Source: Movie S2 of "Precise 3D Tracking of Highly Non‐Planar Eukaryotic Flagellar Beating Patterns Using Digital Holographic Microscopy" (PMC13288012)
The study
The authors develop holoV3C, a label-free method that uses digital holographic microscopy to follow eukaryotic flagella in 3D. They test it on mouse sperm and on the protist Reclinomonas americana.

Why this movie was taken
It is the protist test, with a flagellum about 200 nm wide. The cell is in its feeding stage, attached to the substrate. No stain or fluorescent marker is used. Left: phase reconstruction at one z plane after temporal filtering to remove stationary signal, with the tracked lateral (x, y) position of the anterior flagellum in red; for this species the user manually defines lateral points in each frame. Centre and right (views A and B): the reconstructed flagellum as a red line in 3D, seen from two angles, axes in µm; the fainter red line on the plot floor is probably its xy projection (not explained). Recorded at 200 volumes per second (5 ms apart), playback slowed 40×. Clock in ms; scale bar 10 µm.

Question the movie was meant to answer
What 3D shape does the anterior flagellum take, and how does it change over time?

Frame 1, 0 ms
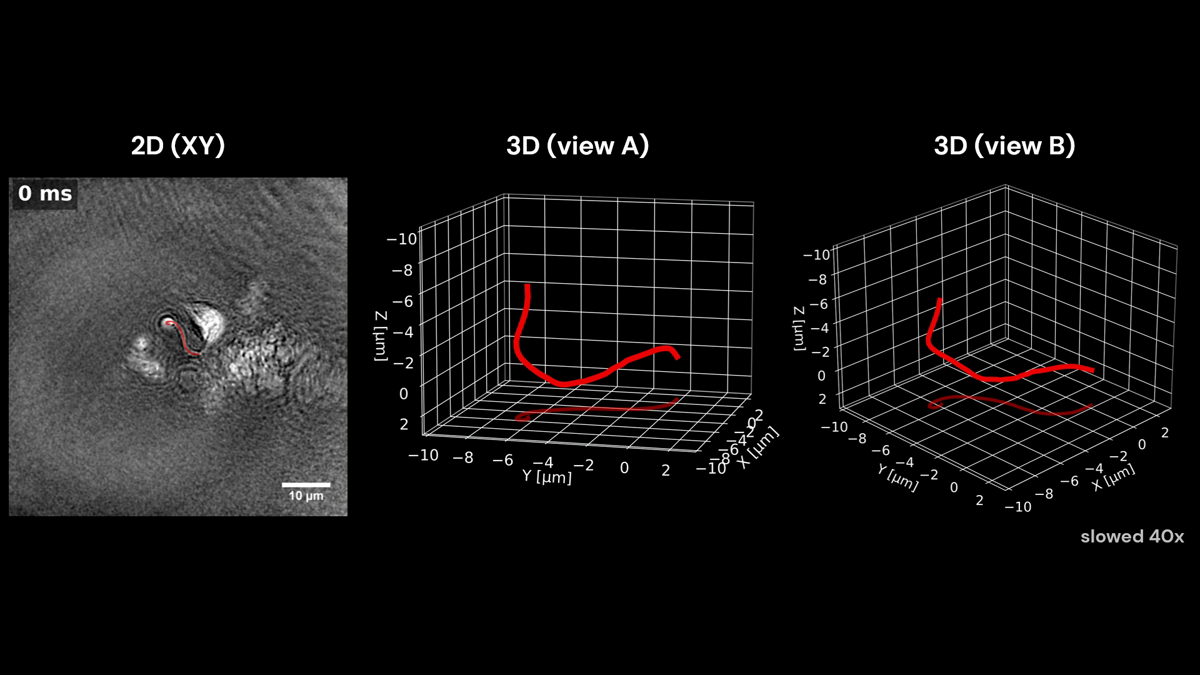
*Reclinomonas americana* is a small bacteria-eating jakobid with two flagella. Other work shows that it lives in a lorica (PMC4772810), and that in jakobids and similar excavates the posterior flagellum beats in a ventral groove and draws water and bacteria through it (PMC6212452, PMC12423646). The anterior flagellum, tracked here, extends more freely; its part in feeding is less clear, though it may help steer flow or prey. As in other motile eukaryotic flagella, dynein motors presumably slide the axoneme's microtubule doublets, and structural constraints turn that sliding into travelling bends. With the cell anchored, such bends would mainly move water rather than the cell. Sampling every 5 ms asks whether those bends stay in a plane or twist through depth.

At this instant the flagellum is strongly bent, and most of its bending runs through depth. Its xy trace is a shallow S with a tight hook at one end, yet in 3D that hooked end turns steeply along z, so the whole flagellum spans about 7.5 µm in depth. A 2D view would foreshorten this segment to almost nothing. Even so, the roughly 17 µm curve stays close to one plane, tilted about 73° from xy, and leaves it by up to 0.9 µm only at the hooked end. The opposite end, placed at the plot origin, is probably nearest the base, but the frame does not mark it. One frame cannot show beat direction, frequency or whether the bend propagates.

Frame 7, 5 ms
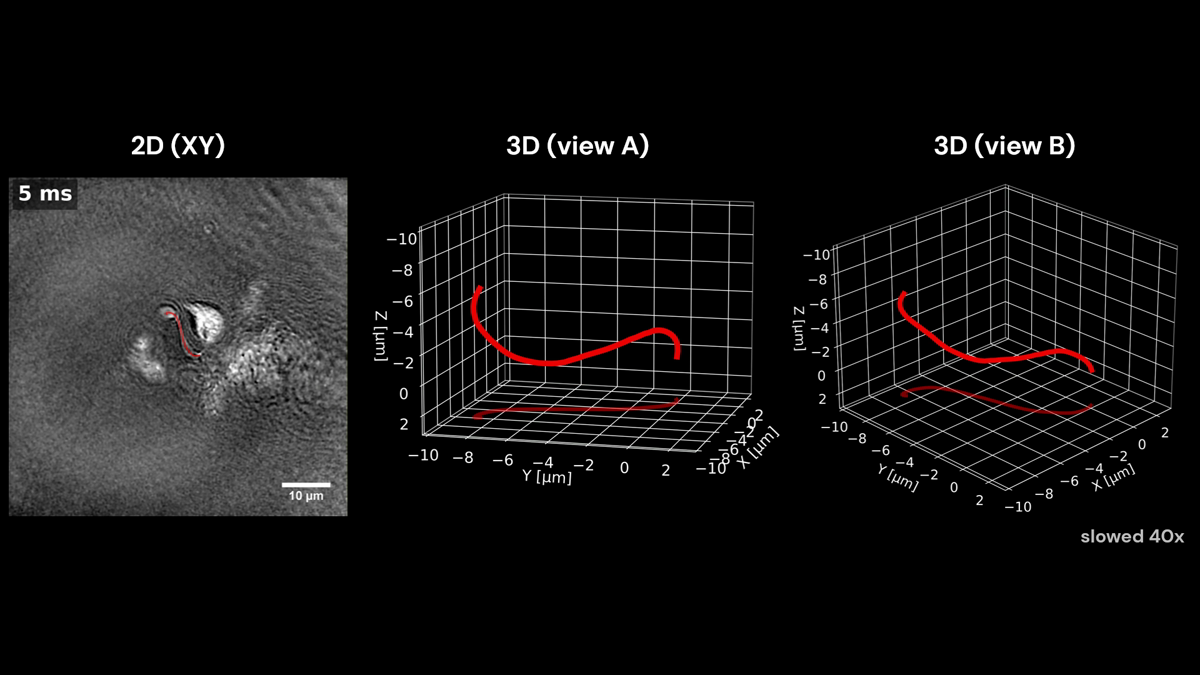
The flagellum appears to be passing a bend toward its tip while a new, opposite bend builds near its base. The free end swings about 2–3 µm outward along y at nearly the same depth. The sharp distal bend now lies closer to the tip, leaving a shorter segment beyond it; it has moved nearly 3 µm along the curve, and the trough behind it about 2 µm. Near the base, the shallow crest deepens from about 1 to 2 µm and shifts about 1.4 µm outward.

This pattern fits base-to-tip propagation at roughly 300–550 µm/s, probably as dynein activity switches between sides of the axoneme and sliding is converted into successive opposing bends. The order of events, with bends growing at one end and running out at the other, is the best sign of which end is the base. The traced end at the plot origin says little, because the plot appears to be drawn relative to that end. Much of the new basal curvature lies in depth, while the hook at the tip opens in the xy projection, so the beat clearly uses depth. Two samples 5 ms apart cannot give the beat period or handedness.

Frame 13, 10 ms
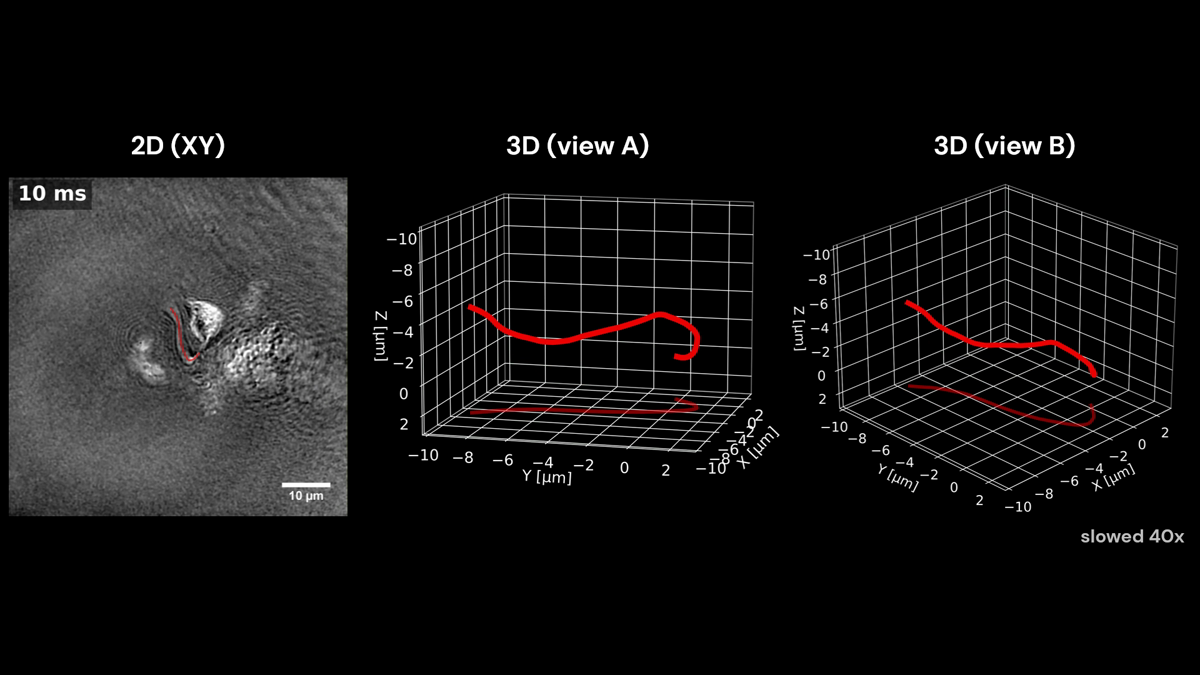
The flagellum completes one bend at its tip as the next becomes a strong hook at its base. The distal hook opens in both depth and the xy projection, leaving the end nearly straight. Near the base, the flagellum now doubles back sharply, with curvature in xy as well as z, so the active bending remains three-dimensional. In the phase image, a thin process continues past the traced end toward the large bright structure beside the flagellum, so the true insertion into the cell probably lies beyond where the trace begins.

The trough beyond the basal crest barely shifts in xy and the crest moves only about 1 µm there, although both are lifted through depth. Measured along the curve, however, each sits about 2.5 µm farther from the traced base, because the growing hook takes up more of the flagellum's length. That supports base-to-tip propagation at about 500 µm/s. Probably, local dynein-driven sliding is building the new bend while the old one runs out at the free tip, though elastic recoil or drag could also help straighten it. No full cycle has been seen yet.

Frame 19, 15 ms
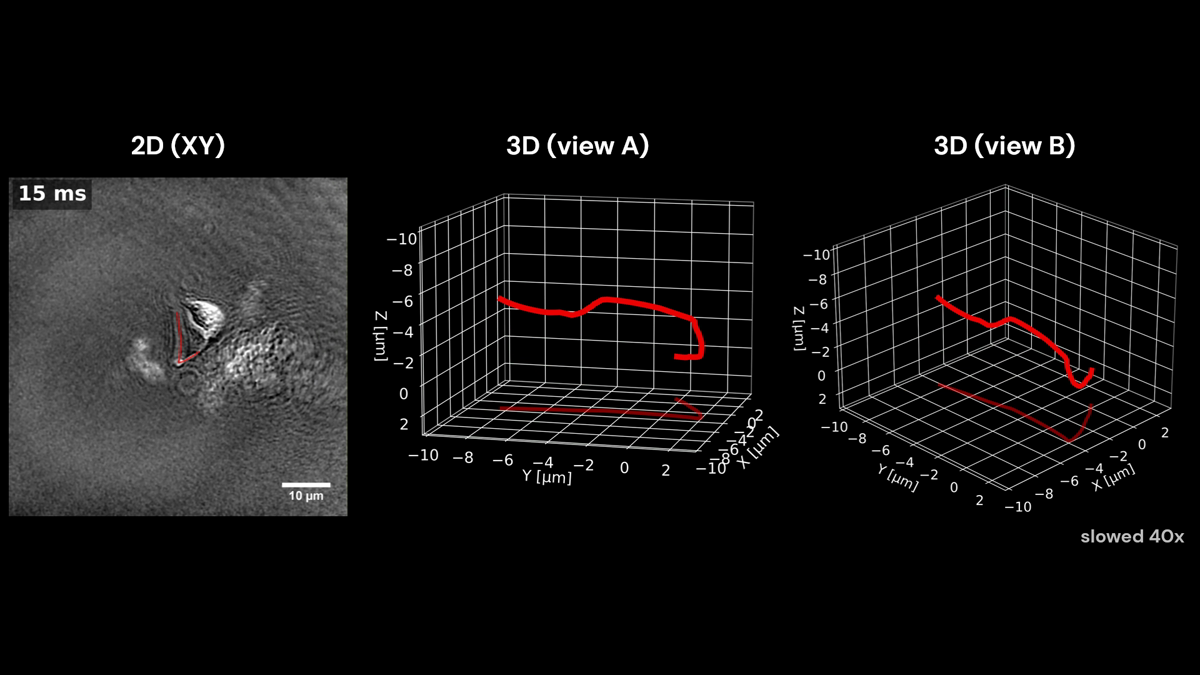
The flagellum drives its new bend away from the base, turning the rounded hook into a sharp V in the xy trace. The bend's apex moves about 2.5 µm farther along the curve, so the basal arm lengthens at nearly constant depth before the flagellum climbs steeply, about 3 µm, through the turn. This strengthens the case for base-to-tip propagation, again at about 500 µm/s. The free end draws back by nearly 2 µm in xy, as expected if a flagellum of fixed length feeds more of itself into the bend.

The crest in depth spreads into a long plateau reaching several micrometres farther tipward, while the trough ahead flattens. That trough moves about 2 µm along the curve but hardly advances in space, so the waveform changes as it travels. Beyond the V, the flagellum is nearly straight in xy yet still undulates in z, so its bending plane differs between base and distal part: the curve now strays about twice as far from any single plane as it did at 0–10 ms. Drag or uneven dynein activity could contribute; the small distal kink may partly reflect depth-fitting error.

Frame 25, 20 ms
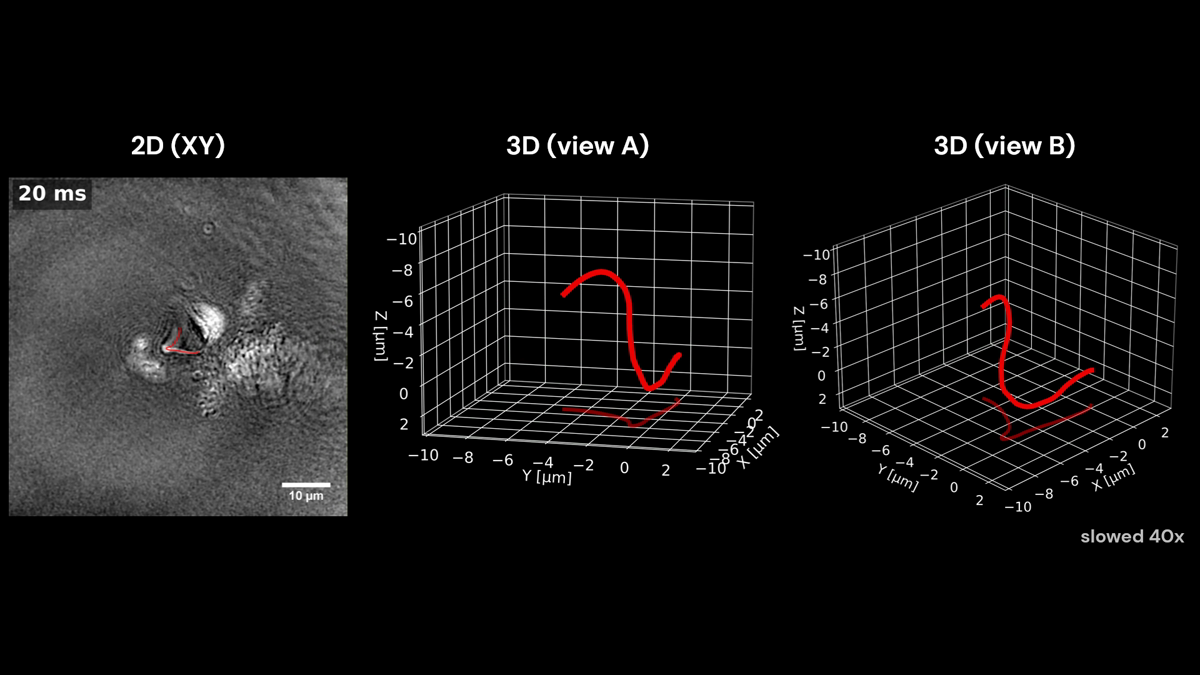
The flagellum carries its bend farther from the base, and the bend now turns mostly through depth. The arm leaving the base swings by roughly 35° in xy and lengthens by about 2 µm. It dips along z, then turns into a steep run of about 8 µm through depth before curving over at a rounded crest. The tip draws in by about 3 µm in xy, so most of the apparent shortening there is length redirected into z.

Along the curve, the bend sits roughly 3 µm farther from the base and the crest lies closer to the tip, supporting propagation at perhaps 500–600 µm/s. The small distal kink has gone: the trough may have run off the tip, or the kink may have been a fitting error. This is the most twisted shape so far, because no single plane holds it and the tip lies more than 2 µm out of the best one. Dynein activity rotating around the axoneme could probably turn the bending plane, since activating the doublets in sequence around the ring should produce a helical bend (PMC8048621); flagellar twist or drag might also contribute. Handedness remains unresolved, and the steep segment is the hardest to trace laterally.

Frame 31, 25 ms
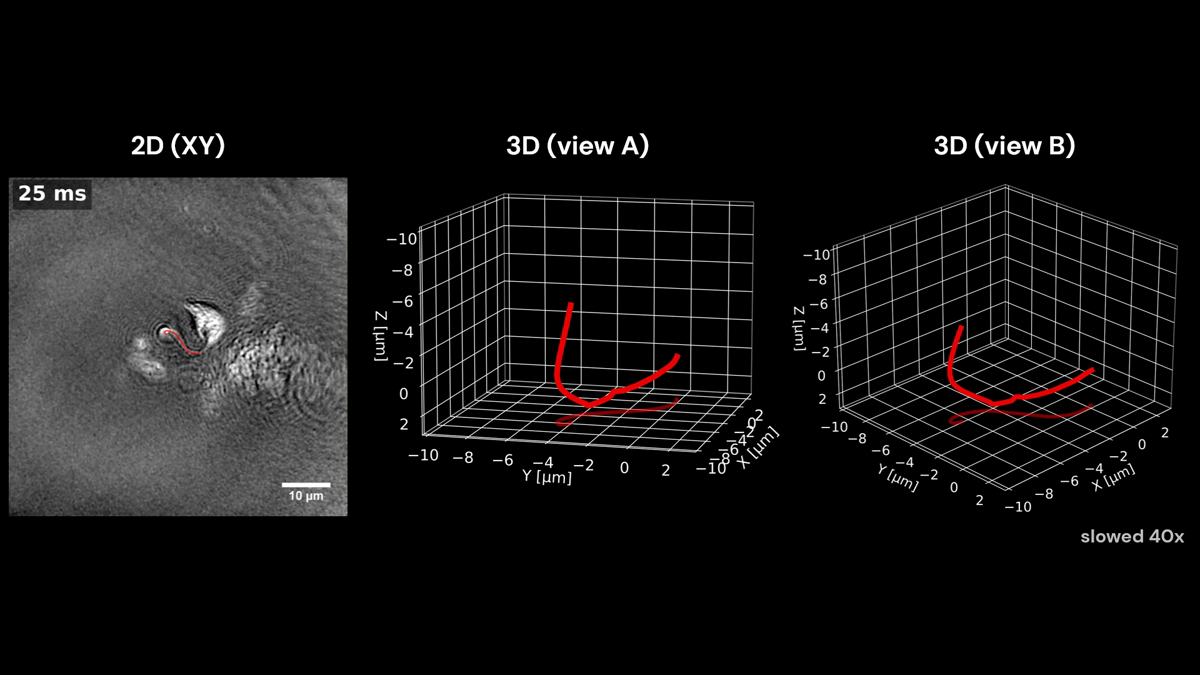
The flagellum has carried its main bend well toward the tip and is probably close to finishing its first beat cycle. The proximal arm lengthens by about 3 µm and straightens, so the bend advances at roughly 500–750 µm/s, at or above the last estimate. Beyond it, the rounded crest is gone and the distal part rises through depth by about 7.5 µm, much of it appearing as only a small hook in the xy trace. That hook curls the opposite way from the 20 ms fold, probably because the steep segment has tipped past vertical rather than because a different bend has appeared.

This shallow S with a steep distal hook resembles the shape at 0 ms but is not yet the same. The trough is about 1 µm deeper, the basal crest has not formed, and the bend still lies more than 1 µm short of its 0 ms position along the curve. The beat is therefore probably not quite complete, and its period is likely a few milliseconds longer than 25 ms.

The traced curve is 1.5–2 µm shorter than before. An axoneme should not contract, so part of the crest may have gone untraced, although at its earlier speed the crest could also have run off the tip.

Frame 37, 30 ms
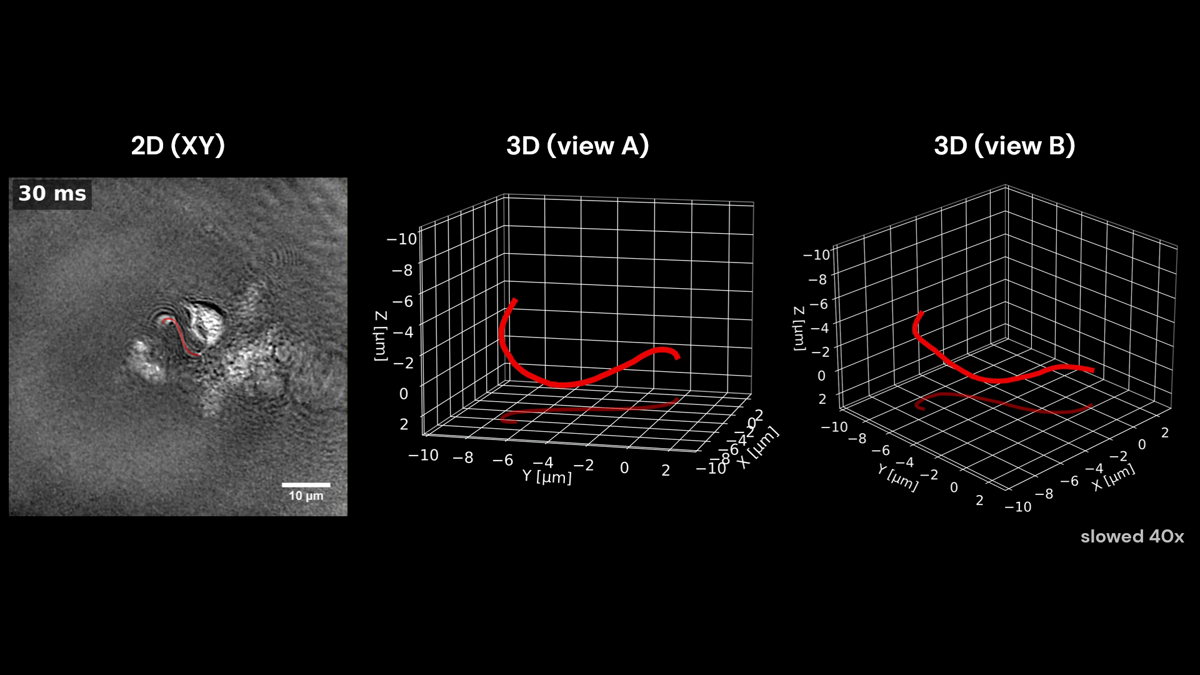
The flagellum completes its first beat and starts its second: while the old bend travels on toward the tip, a new one forms just beyond the base. There the basal segment, nearly straight in depth at 25 ms, now arches into a rounded crest. The trough beyond it becomes shallower and shifts about 1 µm tipward along the curve, and the free end swings about 2.5 µm outward along y at nearly the same depth.

The whole curve now lies within about 0.5 µm of its shape at 0 ms, with crest and trough back at the same distances from the base. This is the first close recurrence and puts the period near 30 ms, or about 33 Hz, though six samples per beat leave it coarse. Over these 30 ms each level of the flagellum has circled once, in one sense, around its mean path, so the beat gyrates in 3D instead of swinging in one plane. Dynein activity has probably begun the next bend near the base before the old one has left.

The traced curve is longer again and its small kinks are gone, so the 25 ms shape was probably undertraced, making its speed estimate less secure. The gyration keeps one direction, but its true handedness is unknown because the depth axis is not tied to the cell.

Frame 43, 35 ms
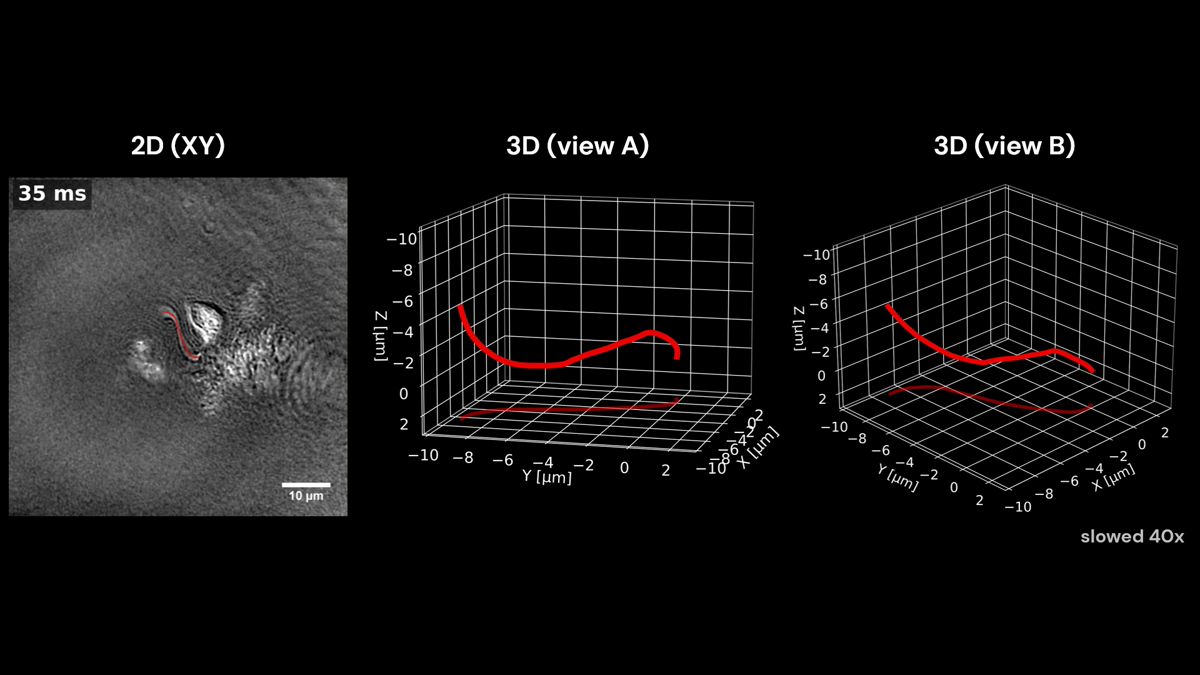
The flagellum unrolls its old bend at the tip while the second beat's new bend strengthens at the base. The distal hook opens almost completely in xy, sending the free end nearly 3 µm farther outward along y at similar depth, although it still curves upward through z. The trough behind it broadens and moves about 2 µm tipward along the curve. The first 1–2 µm beyond the traced base now rises steeply through depth into a tighter crest, which lies about 1.4 µm farther along the curve.

The opening tip and growing basal crest match the 5 ms phase to within about 0.5 µm, so two successive phases now recur 30 ms apart. The crest and trough sit at almost the same distances from the base in both beats, and both move at about 300–400 µm/s here, as they did at this stage of the first beat. The match is closest over the basal part. At the tip the hook is more open and lies about 1 µm less far in depth than at 5 ms, which could be beat-to-beat variation or manual tracing. The bend again starts more slowly near the base than it travels farther out. Handedness remains unresolved.

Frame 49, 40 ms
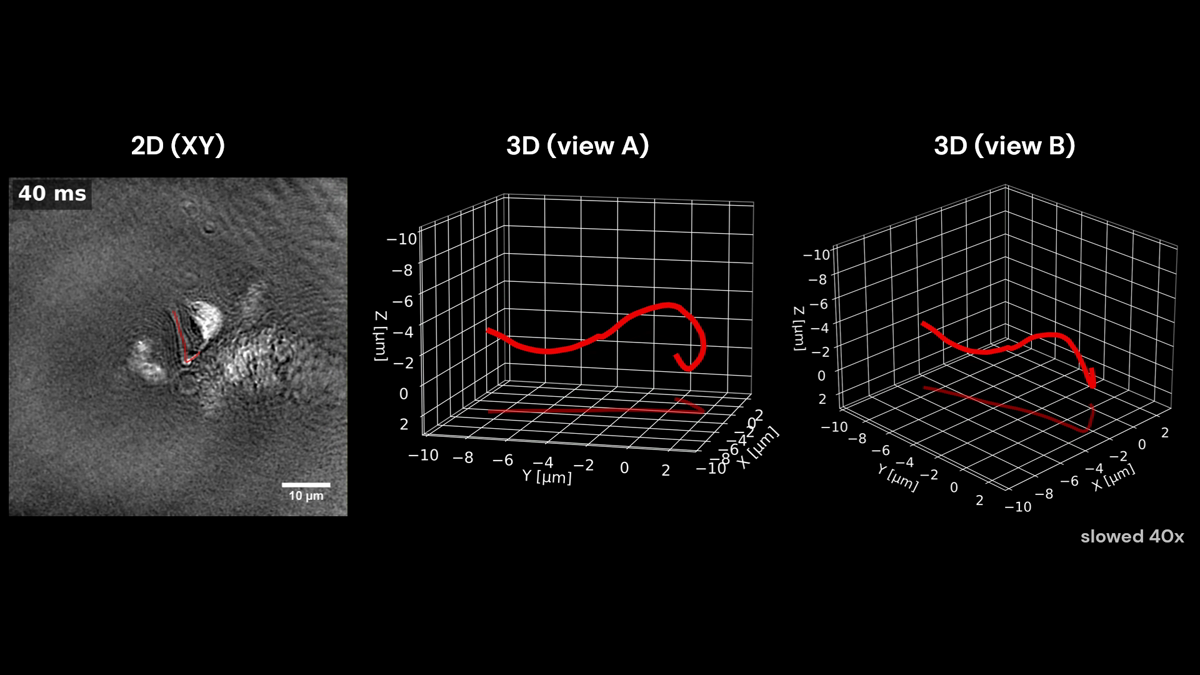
The flagellum drives the second beat's bend away from its base, turning the rounded basal curve of 35 ms into a sharp V in the xy trace. The arm leaving the base dips by about half a micrometre, turns, and climbs 4–5 µm through depth to a taller crest. Along the curve this crest sits roughly 4.5 µm farther out, because the V takes up more length, and the V itself lies about 3 µm farther out than the earlier basal bend. That gives roughly 650–900 µm/s, faster than at the same stage of the first beat. The tip draws in by a little over 2 µm in xy and moves back about 2.5 µm in depth, as expected if a fixed length is feeding the bend.

This shape falls between the first beat's 10 ms hook and 15 ms V, and somewhat closer to the V. A strict 30 ms period would have returned the 10 ms hook, so this part of the beat came a few milliseconds early. Taken together, the recurrences give a period near 28–29 ms, or about 35 Hz, with some beat-to-beat or tracing variation. As at 15 ms, the curve strays farther from one plane than at most other phases, so the twist that accompanies the V seems to belong to the beat, probably through patterned dynein activity. Handedness remains unresolved.

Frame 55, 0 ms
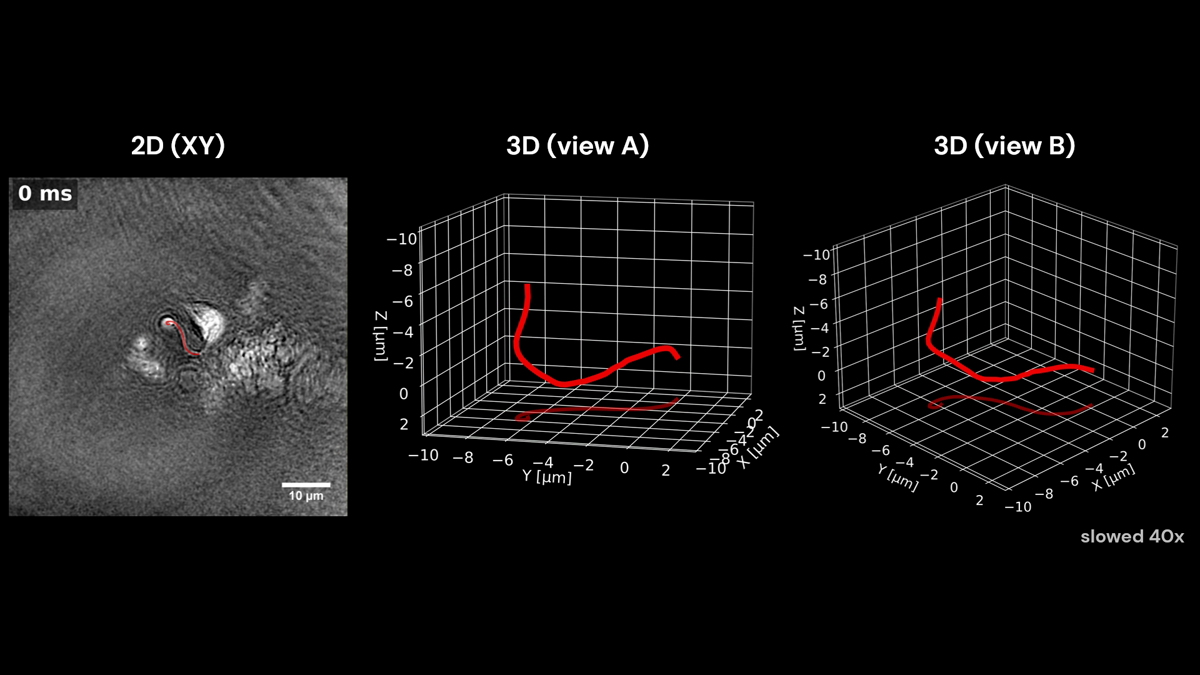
The clock has returned to 0 ms and the flagellum is back in its opening shape, so the movie has looped. This is not a further 5 ms of beating: after 40 ms, the first beat predicts a longer arm and a steep run through depth, whereas here the old bend is already near the tip. It therefore adds no new recurrence and leaves the period estimate of 28–29 ms unchanged. The record spans about 1.4 beats, and the 20 and 25 ms phases are never seen twice.

The replayed shape does sharpen one point. The distal segment climbs steeply through depth while its xy projection curls almost into a small closed loop. Most of the flagellum still lies close to a single steep plane at this phase, so the loop is largely a bend seen nearly end-on. Only the extreme tip, which leaves that plane by just under 1 µm, may twist. Patterned dynein activity or axonemal twist could produce that, though manual xy points on so steep a segment could distort the loop. The clearest twist came instead at 20 ms, in the steep climb. The handedness of the whole wave remains unresolved.

